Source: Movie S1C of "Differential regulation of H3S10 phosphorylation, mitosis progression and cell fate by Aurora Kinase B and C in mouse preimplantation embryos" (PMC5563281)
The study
The authors change the levels of two mitotic kinases, Aurora kinase B (AurkB) and Aurora kinase C (AurkC), in part of the early mouse embryo, and test what this does in cell division and later development.

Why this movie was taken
It belongs to a set of five (control, AurkB or AurkC overexpression, AurkB or AurkC siRNA) filmed around the 2- to 4-cell division. One blastomere of a 2-cell embryo was injected with AurkC mRNA plus Securin-mCherry and H2B-GFP mRNAs; the other was not injected. Red reports Securin-mCherry protein level; green (H2B-GFP) marks chromosomes of the injected blastomere; grey is transmitted light. Time-lapse on an inverted microscope with a 20× objective, about 15 min between frames. The clock printed in the frames is in seconds, from about 17100 to 30600 s; the printed scale bar is 100 µm.

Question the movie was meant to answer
How do the Securin-mCherry signal and the chromosomes of the injected blastomere behave over time when extra AurkC is supplied?

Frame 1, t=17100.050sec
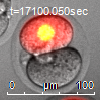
This is a 2-cell mouse embryo inside its zona pellucida, with a probable polar body wedged beside the cleft between the blastomeres. One blastomere translates the injected mRNAs, while its unlabelled sister carries no reporter and serves as an internal reference for division timing. In a normal mitosis, securin holds separase inactive until all kinetochores are properly attached to spindle microtubules. The checkpoint then releases APC/C-Cdc20, securin is destroyed, and separase cuts cohesin so that chromatids part. Aurora kinases in the chromosomal passenger complex destabilise faulty attachments, which can also keep the checkpoint active. Extra AurkC could therefore alter how long securin persists, or how cleanly chromosomes align and separate; if file order is right, this embryo tests that.

The injected blastomere is still in interphase, or at latest very early prophase: H2B-GFP fills a rounded nucleus about 20 µm across, with no condensed plate. Given the 2-cell mouse embryo's long G2, it is probably in G2, though DNA content is not measured here. Securin-mCherry is abundant throughout the cytoplasm and apparently in the nucleus too, where it overlaps H2B-GFP, so a stockpile exists before anaphase. The sister is also undivided, so neither cell has begun cleavage.

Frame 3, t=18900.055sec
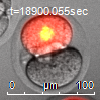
The injected blastomere has entered mitosis and its nuclear envelope has very probably broken down. At clock 18000 s H2B-GFP still filled a smooth, round nucleus about 20 µm across. By 18900 s the chromatin has drawn into a smaller, ragged-edged mass about 17 µm wide, and the cytoplasmic H2B-GFP haze has more than doubled, reaching parts of the cell well away from the chromatin. That is expected when a nucleus opens and spills its unbound histone, so condensation and envelope loss fell largely within one 15-min interval. This places the cell in prometaphase, although no marker shows the spindle. The cell outline has hardly changed.

Securin-mCherry remains high throughout the cytoplasm, with no sign of loss, though much of it is near the top of the display range, so a small fall could be hidden. Spindle microtubules should now be seeking kinetochores, the stage at which Aurora kinases correct faulty attachments. The high securin does not prove a strong checkpoint: in normal 2-cell mouse embryos securin destruction begins right after envelope breakdown, uncoupled from spindle completion [PMC10965688]. One prometaphase-like frame says nothing yet about an AurkC effect. The uninjected sister remains undivided; without a chromatin label its mitotic stage cannot be read.

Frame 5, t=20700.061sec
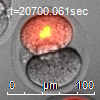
The injected blastomere's chromosomes appear to be congressing into a plate, while securin has begun to fall. The H2B-GFP mass narrows from a ragged clump about 17 µm across to an oblong band roughly 17 by 11 µm, mostly by clock 19800 s. Short chromatin projections still stick out from one flank then and have mostly been drawn in by 20700 s. This is what spindle microtubules produce as they gather chromosomes at the equator. The band is still thick and lopsided, so alignment may be incomplete, or the plate may be tilted.

Securin-mCherry is still near its interphase level at 19800 s and about a fifth lower at 20700 s, across the whole cytoplasm. Loss therefore becomes clear roughly 30–45 min after the envelope broke down, while the plate is still forming. This suggests that APC/C-Cdc20 is already active. It need not mean the checkpoint has just been satisfied, because early securin loss is normal in 2-cell mouse embryos [PMC10965688]. Bleaching could contribute, though the labelled neighbouring embryo does not fade obviously. Much securin remains, probably enough to restrain separase, and the chromatin is still one mass with no furrow. Whether extra AurkC alters the timing cannot be judged from this cell alone. The uninjected sister remains undivided.

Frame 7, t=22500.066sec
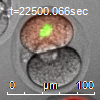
The injected blastomere keeps losing securin, yet its chromosomes have not separated. Securin-mCherry falls evenly through the cytoplasm to about 60% of its interphase level at clock 21600 s and about 40% at 22500 s, roughly a fifth of the starting pool per 15 min. H2B-GFP still marks one compact, uneven mass about 17 by 12 µm, essentially unchanged, with no gap between daughter sets and no furrow.

APC/C-Cdc20 is therefore probably active, and enough securin may remain to hold separase back, especially as the injected mRNA adds to the normal pool. In many mitotic cells securin goes only once the checkpoint is satisfied, but in normal 2-cell mouse embryos its destruction starts right after envelope breakdown, whether or not the spindle is finished [PMC10965688]. A gradual fall before anaphase therefore need not reflect extra AurkC. The loss may first consume securin that is not bound to separase, as in mouse oocytes [PMC8280194]; this movie cannot separate the two pools. Bleaching is a poor explanation, as the neighbouring embryo stays bright. The cell has been in mitosis for a little over an hour, with chromosomes gathered but not separated. The uninjected sister is also undivided.

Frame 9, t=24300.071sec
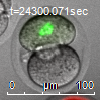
The injected blastomere has now lost nearly all detectable securin, and its chromosomes may be starting anaphase. Securin-mCherry fell to about 20% of its interphase level by clock 23400 s and about 6%, close to background, at 24300 s. With securin gone, the cytoplasmic haze of H2B-GFP that has been present since mitotic entry becomes plain; it is probably histone not bound to chromatin, and its persistence fits a nuclear envelope that is still open. The neighbouring embryo stays bright, so sustained APC/C-Cdc20 destruction explains the securin loss better than bleaching. 

The chromatin stayed compact at 23400 s, then broadened by about a fifth in area and became mottled. Separase cutting cohesin would let the chromatids begin to part, but no clear gap separates two daughter sets; a tilted or loosening plate could look similar. The cell has also lengthened by about 5 µm since 22500 s, compatible with anaphase elongation, yet shows no furrow. Mitosis has lasted 90–105 min since the envelope broke down; attributing any of that to AurkC requires the control. The uninjected sister remains undivided.

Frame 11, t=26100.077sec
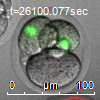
The injected blastomere has completed anaphase and cleaved. By clock 25200 s H2B-GFP marks two chromatin masses about 30 µm apart, so chromatid separation took less than about 15 min once securin was nearly gone, as expected when separase is freed to cut cohesin. At that moment a thin tail of H2B-GFP, about 5 µm long, trails from one mass toward the other, probably a chromosome or chromatid arm lagging behind its set. The cortex was already dividing too: curved cell borders cross the blastomere almost from edge to edge at 25200 s, so the actomyosin furrow, probably placed by the spindle midzone, was well advanced. By 26100 s there are two daughters that overlap in projection, though the final cut between them cannot be resolved.

The masses now sit about 42 µm apart and are slightly larger, suggesting early decondensation in telophase, though one is still oblong. The tail has gone, so the trailing chromatin was probably drawn into its daughter set. The two masses are similar in size, with no bridge between them now, although small errors would escape this resolution. H2B-GFP haze still fills the cytoplasm, so nuclear import has not visibly resumed. Extra AurkC, if present, therefore blocked neither securin loss nor cytokinesis. The uninjected sister remains undivided, giving a 3-cell embryo.

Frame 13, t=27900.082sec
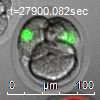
The injected blastomere's daughters are leaving mitosis and rebuilding interphase nuclei, while the uninjected sister has probably cleaved too. The in-focus daughter's H2B-GFP mass, oblong and about 13 by 10 µm at 26100 s, is a smooth, nearly round disc about 13 µm across by 27000 s and has stayed so. The cytoplasmic haze of H2B-GFP falls back to its pre-mitotic level between 26100 and 27000 s, suggesting that envelopes reformed and began importing free histone within that interval. The other nucleus is out of focus, so its ragged outline is not evidence of missegregation. Securin-mCherry has not returned, consistent with APC/C remaining active into early interphase, or with too little new synthesis so far.

The sister was still one oval cell at 27000 s. By 27900 s a curved boundary crosses it, with one part rising under the injected pair, so the embryo is probably at the 4-cell stage. The injected blastomere therefore divided first, by about 30–60 min. Mouse 2-cell blastomeres normally divide asynchronously [PMC5062000], so the order alone does not reveal an AurkC effect, but it gives no sign that extra AurkC held division back relative to the sister.

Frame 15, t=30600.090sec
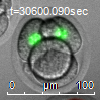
The embryo is now convincingly at the 4-cell stage, because the uninjected sister's two daughters can be told apart. At clock 28800 s they still mostly overlapped. After a 30-min step, one is a rounded cell about 48 µm across, and the edge of the other emerges clearly beneath it, away from the injected pair. This supports the earlier reading of cleavage near 27900 s. The cells have probably slid toward a more compact packing inside the zona.

The injected daughters remain in interphase. Their H2B-GFP nuclei moved from about 48 µm apart to 40 and then 32 µm, leaving the outer cortex for deeper in each cell, probably through microtubule- and dynein-based centring. Both nuclei are about 14 µm across and similar in size, with no sign of a micronucleus at this resolution. Securin-mCherry was still at its post-mitotic low at 28800 s. At 30600 s it cannot be judged, because the neighbouring embryo's signal and the residual background drop as well, which points to a change in recording or display rather than to biology.

Injected AurkC, if present, was therefore compatible with securin loss, two-way segregation and cleavage. Whether it changed the length of mitosis or caused minor chromosome errors cannot be settled from this one embryo.

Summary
The injected blastomere passed through one mitosis, with its chromosomes separating after securin was nearly gone. Securin restrains separase; once APC/C-Cdc20 destroys it, separase can cut cohesin and free the chromatids. At 17100 s securin filled the interphase cell and H2B-GFP filled a round nucleus. By 18900 s the chromatin had condensed and free H2B-GFP had spilled into the cytoplasm, so the nuclear envelope had probably broken down; by about 19800 s the chromatin formed a band. Securin-mCherry was about 80% of its interphase level at 20700 s, 40% at 22500 s and 6% at 24300 s, while chromatin stayed one mass that broadened only at the end. Two separated sets, one with a short trailing strand, and an advanced furrow were present at 25200 s, and two daughters at 26100 s. Envelope breakdown to anaphase therefore took about 90–120 min. Free histone left the cytoplasm by 27000 s as nuclei reformed, and these moved deeper into each cell by 30600 s. The uninjected sister probably cleaved between 27000 and 27900 s, about 30–60 min after the injected cell, and the embryo reached the 4-cell stage.

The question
The movie answers the descriptive question well, but the effect of AurkC only partly. Securin fell steadily over about an hour, was nearly absent before the chromosomes clearly parted, and segregation gave two similar masses. If this is the AurkC embryo, extra kinase blocked neither securin loss, segregation nor cytokinesis. The control clip (by file order) took longer: about 150–180 min from envelope breakdown to anaphase, with securin halved after roughly 95–110 min, against about 55–70 min here. That gives no sign of delay and is compatible with acceleration, but it is one embryo each. In the presumed AurkB overexpression clip the chromosomes never separate in more than three hours, so the assay can show a block. AurkC protein was not measured, 15-min sampling blurs the timing, and small segregation errors would escape this resolution.

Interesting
1. Securin began falling about an hour before chromosomes separated. The control does the same, and normal 2-cell embryos start destroying securin right after envelope breakdown, uncoupled from spindle completion [PMC10965688], so this is probably a feature of the stage rather than of AurkC. Whether the early loss is of free, separase-unbound securin, as in mouse oocytes [PMC8280194], is not known here. Test it with destruction-box-mutant securin, lower mRNA doses, a separase sensor and Mps1 inhibition.

2. Securin-mCherry did not return for about 60 min after anaphase, through 28800 s, though H2B-GFP stayed bright; the last frame cannot extend this because its securin channel is darker even in the neighbouring embryo. APC/C-Cdh1 may keep destroying it in early interphase, or its mRNA may be exhausted; H2B-GFP is long-lived, so it does not exclude the latter. Confidence in either cause is low. Test Cdh1 depletion, a degradation-resistant reporter and mRNA quantification.

3. A chromatin strand trailed one daughter set in anaphase and was gone 15 min later. The control shows an even longer strand, so trailing chromatin is not specific to extra AurkC. It is fairly certain that the strand exists, not that it was a true lagging chromosome. Faster confocal imaging with a kinetochore marker would tell.

4. The injected cell divided first and spread its chromatin across the view, whereas its sister's daughters mostly overlapped at 28800 s. The two divisions may have been nearly perpendicular, giving a tetrahedral embryo; later sliding could mimic this. Division order and orientation at this cleavage have been linked to cell fate [PMC5062000]. Confidence is moderate. Three-dimensional imaging with spindle labels, control injections and lineage tracing would test orientation, order and fate.

